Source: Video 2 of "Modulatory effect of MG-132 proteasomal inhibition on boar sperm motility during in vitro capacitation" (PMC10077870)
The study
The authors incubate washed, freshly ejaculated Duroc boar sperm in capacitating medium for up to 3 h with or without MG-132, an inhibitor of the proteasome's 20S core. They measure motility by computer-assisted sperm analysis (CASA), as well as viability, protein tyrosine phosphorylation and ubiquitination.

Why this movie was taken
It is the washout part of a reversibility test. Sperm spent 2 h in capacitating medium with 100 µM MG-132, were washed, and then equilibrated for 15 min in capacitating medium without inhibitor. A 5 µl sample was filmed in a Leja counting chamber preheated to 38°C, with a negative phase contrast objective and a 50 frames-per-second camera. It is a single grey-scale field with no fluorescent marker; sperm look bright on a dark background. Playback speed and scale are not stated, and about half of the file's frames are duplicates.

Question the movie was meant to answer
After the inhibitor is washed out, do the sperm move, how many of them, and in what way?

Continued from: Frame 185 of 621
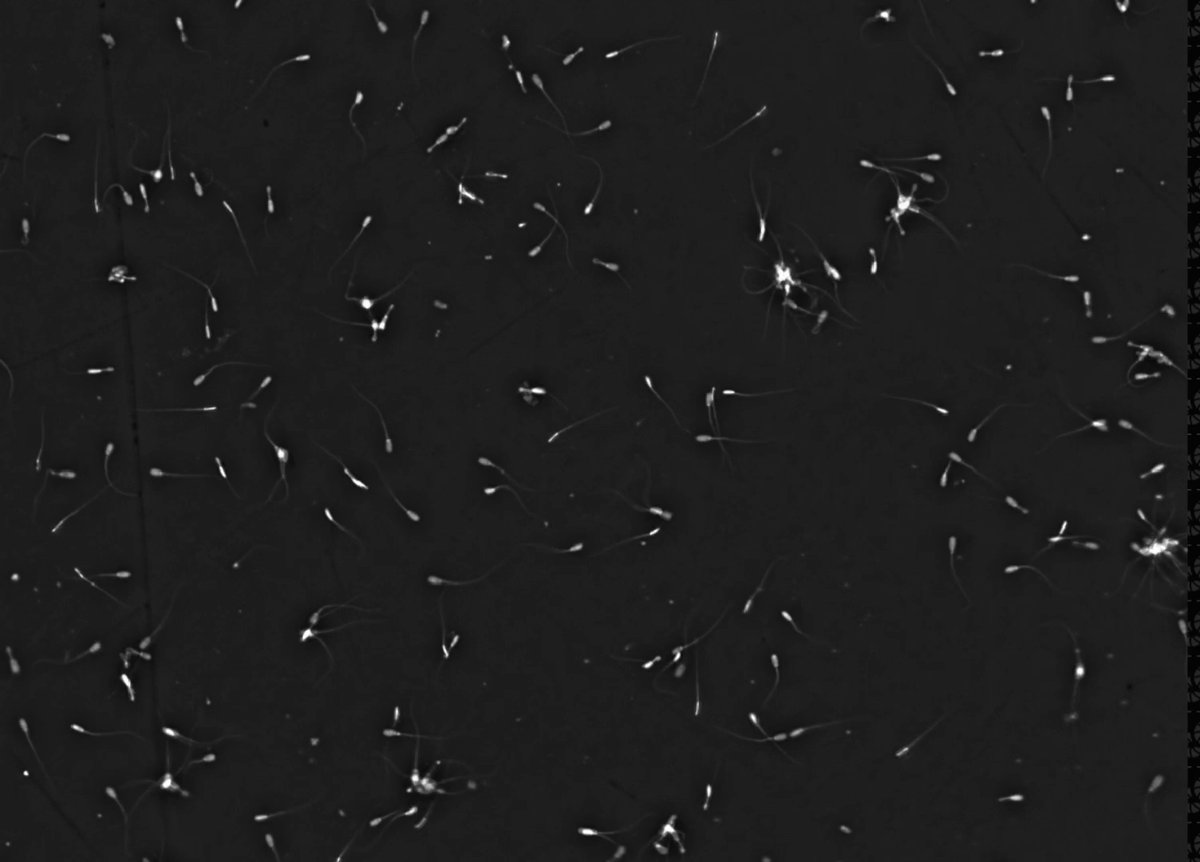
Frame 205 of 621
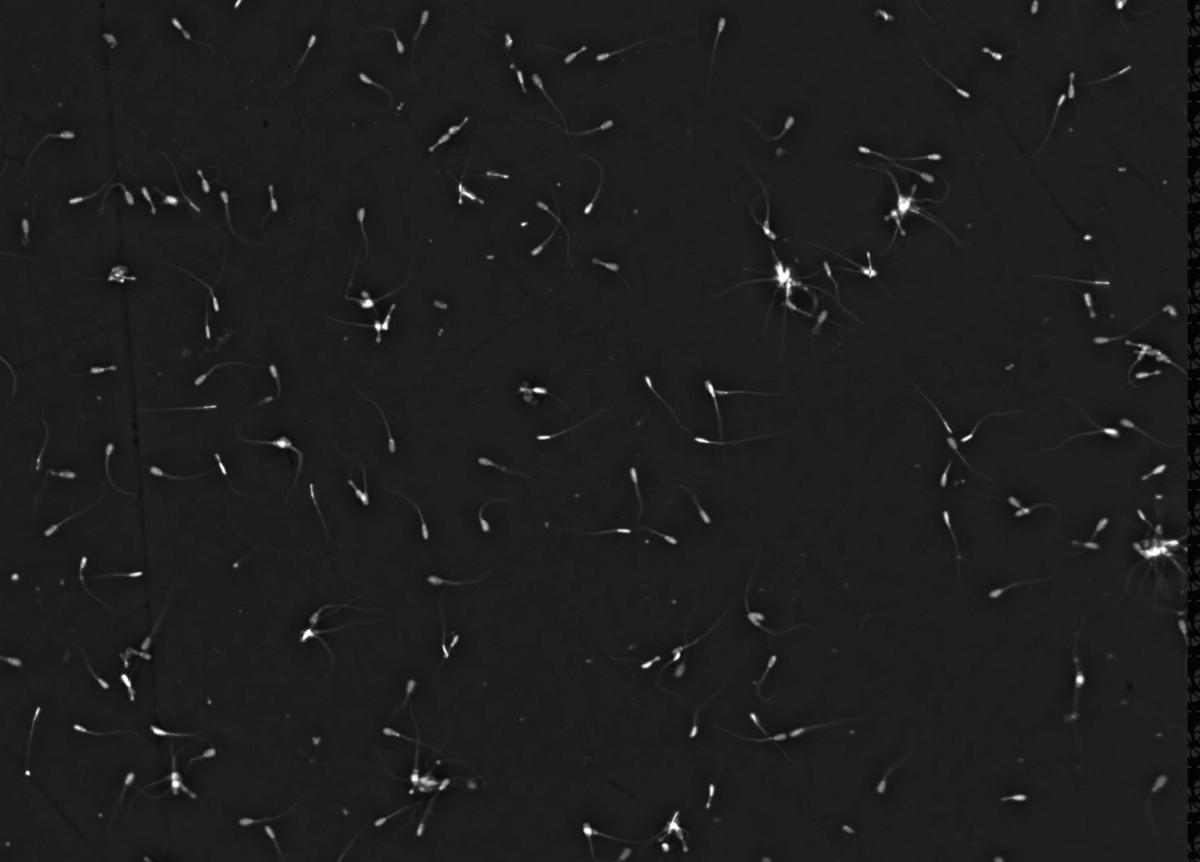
Free sperm keep swimming and again meet head-first, giving the chances for agglutination already seen on earlier passes. Between the central rosettes, the two-tailed swimmer leaves the left one's edge, travels about two head lengths and overlaps a stationary sperm. On the right, two swimmers approach from opposite sides, one curving downward, until both heads reach a third, nearly still cell. Below the rosettes, two more end with heads overlapping and one tail strongly bent. These repeat the same encounters, so they add no new cases.

Near the centre, one sperm creeps about a head length into stationary cells and stays there, its head switching between broad and edge-on. It therefore still beats while going nowhere, through obstruction or early adhesion.

A head-joined group in the left half swings its tails to new directions with little travel, as opposed thrusts would do. By contrast, the splayed-tail group and V-shaped pair scarcely change even in tail shape, so their flagella are probably inactive. Rosette cores and rigid cells stay put.

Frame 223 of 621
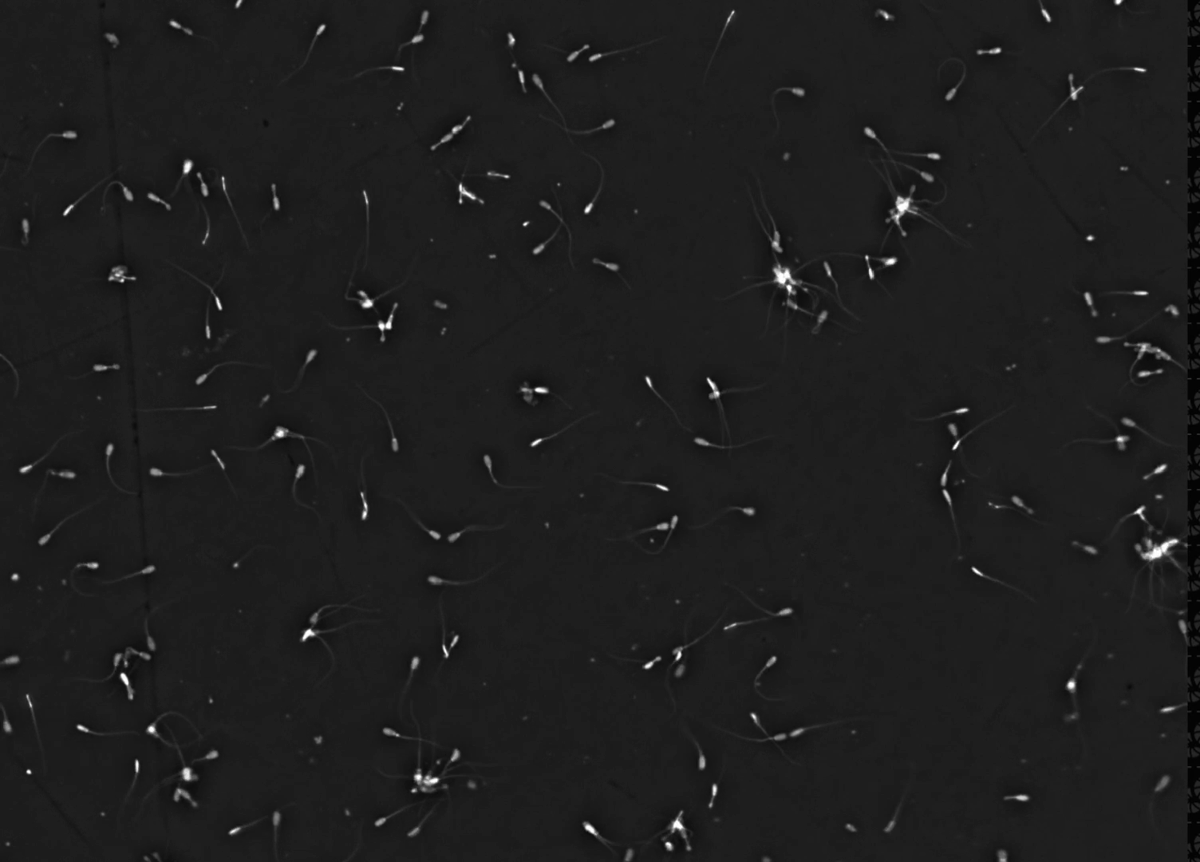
The free sperm keep swimming, and most of the head-first contacts I listed as candidates for agglutination now resolve as crossings. In the right-hand trio, both swimmers pass over the slow cell: one swings round and leaves sideways, the other slides just beyond it. The overlapping pair below the rosettes separates in opposite directions by about two head lengths, and the two-tailed swimmer between the central rosettes slides past its stationary neighbour. Head contact alone therefore often fails to bind these cells, at least this briefly.

One exception is the beating sperm near the centre, which remains against its stationary partners while a tail there swings into a loop and back. That fits early adhesion or obstruction better than loss of motor activity. Another is in the lower left, where a swimmer runs into a small stationary group and keeps beating against or beside it.

Steering also continues. Below the right-hand trio, a sperm turns from obliquely downward to obliquely upward, probably through asymmetric bending. Two sperm travelling together creep toward the left rosette's edge, and two swimmers left of centre end nearly head-to-head. Rosette cores and rigid cells stay put.

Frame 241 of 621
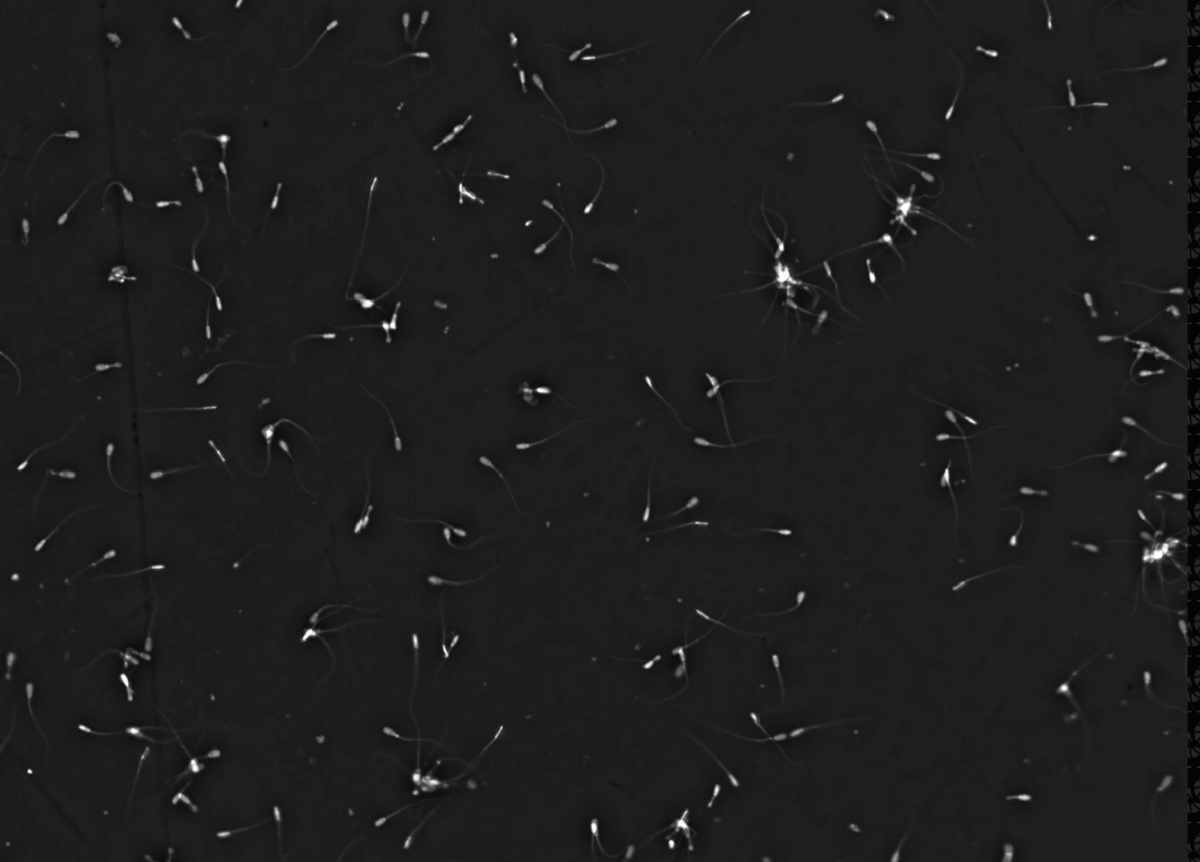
Free sperm are turning and pulling away from neighbours by flagellar thrust. On the right, one leaves the motionless cell it was touching, turns downward and travels two to three head lengths, so its partner obstructed or crossed it without binding it. Below, another swings from obliquely upward to obliquely downward through a hooked bend but gains only about a head length, fitting asymmetric beating. The joined pair from between the rosettes creeps to the right one's edge and is touching it when the pass ends, while rosette cores and rigid cells stay put.

These are the events of frames 125 and 183 seen again, because the file replays one short recording. The pass supports mixed motility after washout, but repeated contacts are not independent events. It ends with the pair still at the right rosette and two other sperm newly at the left one, so it cannot show whether those contacts, or the swimming itself, last.

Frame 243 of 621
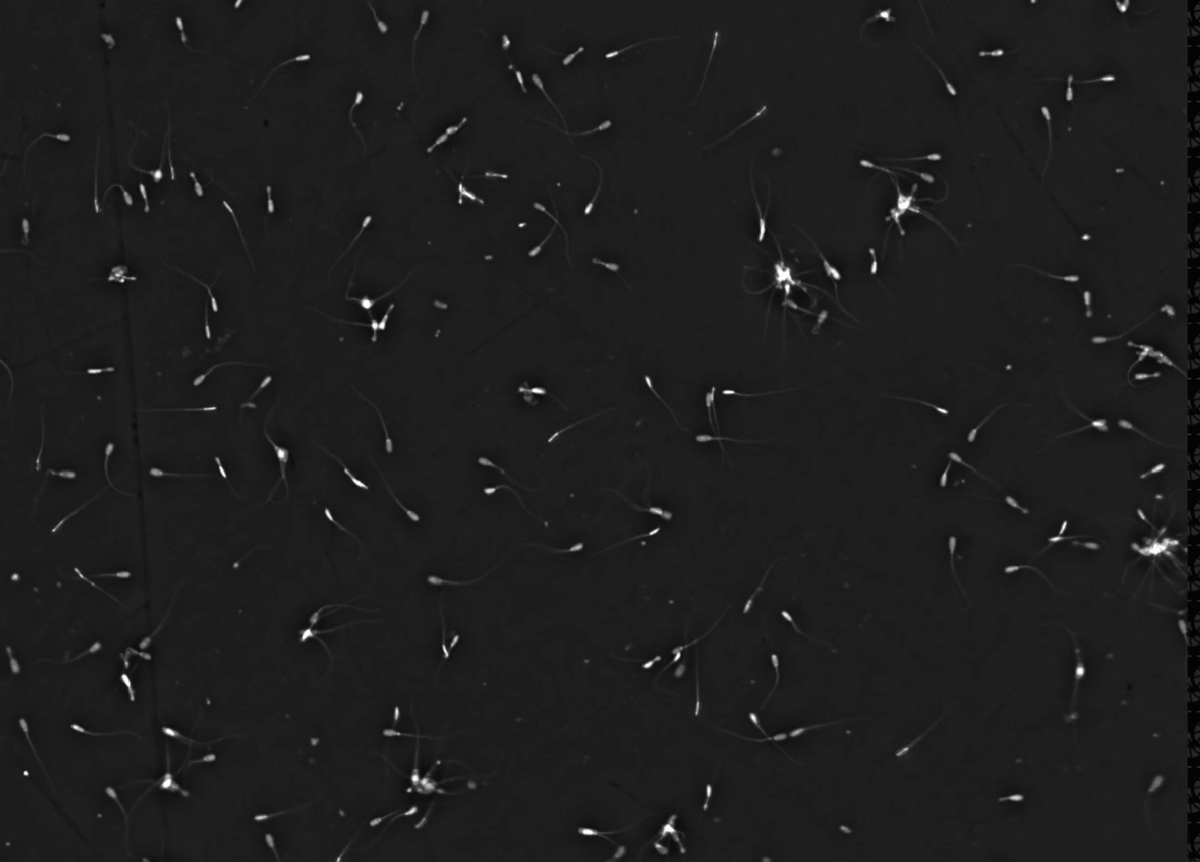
The sperm have not done anything new here: the recording has restarted on the same 58-frame schedule. The rearranged swimmers are therefore the starting positions, and the previous frame shows where they end up.

Read in that order, the two frames sort the population by net travel. Many free sperm leave their places, whereas rigid cells, the splayed-tail group and the rosette cores finish essentially where they began. Debris and some non-swimmers shift about half a head length together, consistent with weak flow. A small head-bound group in the left half instead moves about two head lengths against that shift and reorients its tails, so unbalanced flagellar thrust explains its motion.

Each pass shows only about half of the camera frames; different passes fill the gaps and together give 60 different images. At 50 frames per second one swim lasts about 1.2 s, enough to show mixed motility and measure speed but not persistence. Heads then rock about eight times a second, close to the 9 Hz beat-cross frequency of untreated boar ejaculates (PMC8301001), which supports that timing.

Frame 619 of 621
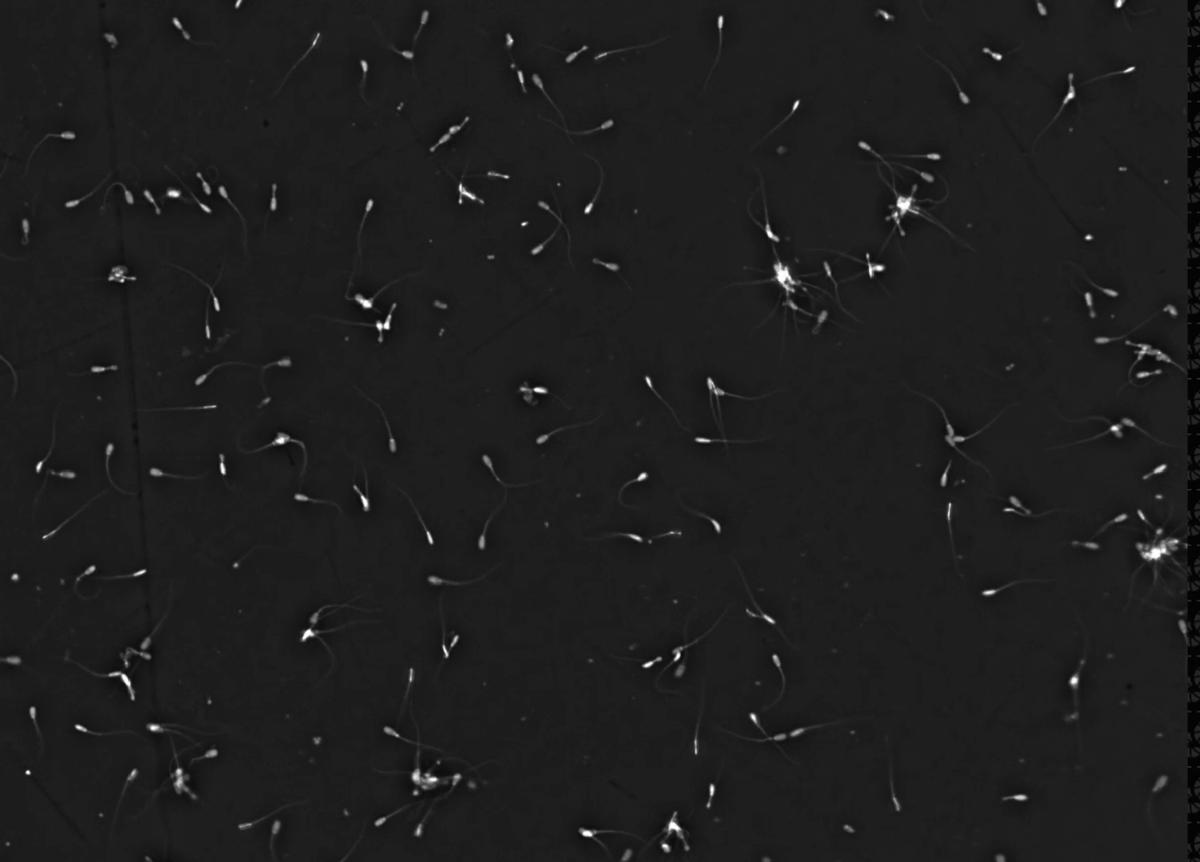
The sperm are nearly midway through the same short swim, not at a later stage of recovery. Three meetings recur at their familiar sites: the joined pair overlapping a stationary cell between the central rosettes, two swimmers converging beside the slow cell on the right, and two heads overlapping below the rosettes. Each is one encounter seen again, and the full pass shows all three sliding past.

Compared with the pass's start, free sperm have advanced by flagellar thrust: one leaves the bottom cluster head-first, and another reaches a small stationary group in the lower left. A head-joined group has swung its tails from up and down to sideways while moving about a head length, as off-axis beating would produce. The splayed-tail group and many rigid cells are unchanged.

Working flagella therefore coexist with inactive cells after washout: about 45% of the resolved heads are travelling. In the companion movie, filmed with MG-132 still present, only about 4 of 75 travel. The contrast fits a reversible block of motility, but each movie is one field and neither shows an untreated sample or lasting motility.

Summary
Boar sperm swim when flagellar dynein uses ATP to slide microtubules and send bends along the tail. After MG-132 washout, one part of the population does this and another does not. The movie replays a single pass about every 58 frames. Each pass shows about half of its 60 camera frames, so the swim lasts about 1.2 s at 50 frames per second, and later frames are not later recovery.

Early in the pass (frames 69, 127, 185, 243), swimmers start out in diverging directions. Midway (147, 205, 619), they meet other sperm head-first. By the end (67, 125, 183, 241), many of those contacts have separated, several cells have turned, and the fastest have travelled six to eight head lengths. Their heads alternate between broad and edge-on, so they roll. Other flagella beat while the head barely moves. Joined sperm whose tails push the same way also travel: one two-tailed swimmer crosses from the left rosette to the right one, and two sperm together reach the left. Rosette cores and many rigid single cells stay put. Another head-bound group moves about two head lengths against a weak drift and turns, probably because its tails pull unequally.

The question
Sperm do move after washout: comparing frame 185 with frames 619 and 125 shows many free cells advancing head-first. Of roughly 140 resolved heads, about 45% travel, about 50% are still and the rest rock in place. If a head is 9 µm, the typical mover covers about 25 µm/s net and 34 µm/s along its smoothed path, and the fastest 45–60 µm/s net. Heads rock at about 8 Hz. Ordinary boar ejaculates give similar values (net 24–43 µm/s, beat-cross about 9 Hz; PMC8301001). Most bends are moderate, and widespread hyperactivation is not evident.

In the companion movie, filmed with the inhibitor still present, only about 4 of 75 heads travel. The contrast supports a reversible block of motility. Each movie is a single field, though, so washing, sampling or sticking to glass could contribute. Full recovery needs an untreated control, replicates and a longer recording.

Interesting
1. Head-first contacts often fail to bind, but not always. Encounters below and between the rosettes slide past (147, 165, 205, 223). Yet a beating sperm near the centre stays against a stationary pair for about 0.8 s, and joined sperm end the pass touching each large rosette (67, 183, 241). Agglutination may need longer contact or a sticky subset, and joined cells may add to rosettes together. I am sure of the separations, less so of any docking. Tracking contacts for minutes would test this, with D-penicillamine, which limits boar rosettes that toxicants promote (PMC11911929).

2. Some sperm beat without progressing, near stationary neighbours or with the head almost fixed (45, 183, 223). Attachment rather than motor failure may limit them, so motility scores could miss active tails. I am moderately sure. Non-stick chambers and flagellar tracking would separate the two.

3. Non-swimmers keep straight or fixed curved tails throughout. They could be dead, short of ATP, glass-bound or still affected by the inhibitor, and I cannot tell which. A link from proteasome to motility is plausible: in mouse sperm the related inhibitor MG115 lowered motility and kept a mitochondrial regulator, cyclophilin D, from being degraded (PMC10802072). Viability and mitochondrial stains on the same cells, ATP reactivation of permeabilised sperm, and proteasome activity measured after washout would distinguish these.

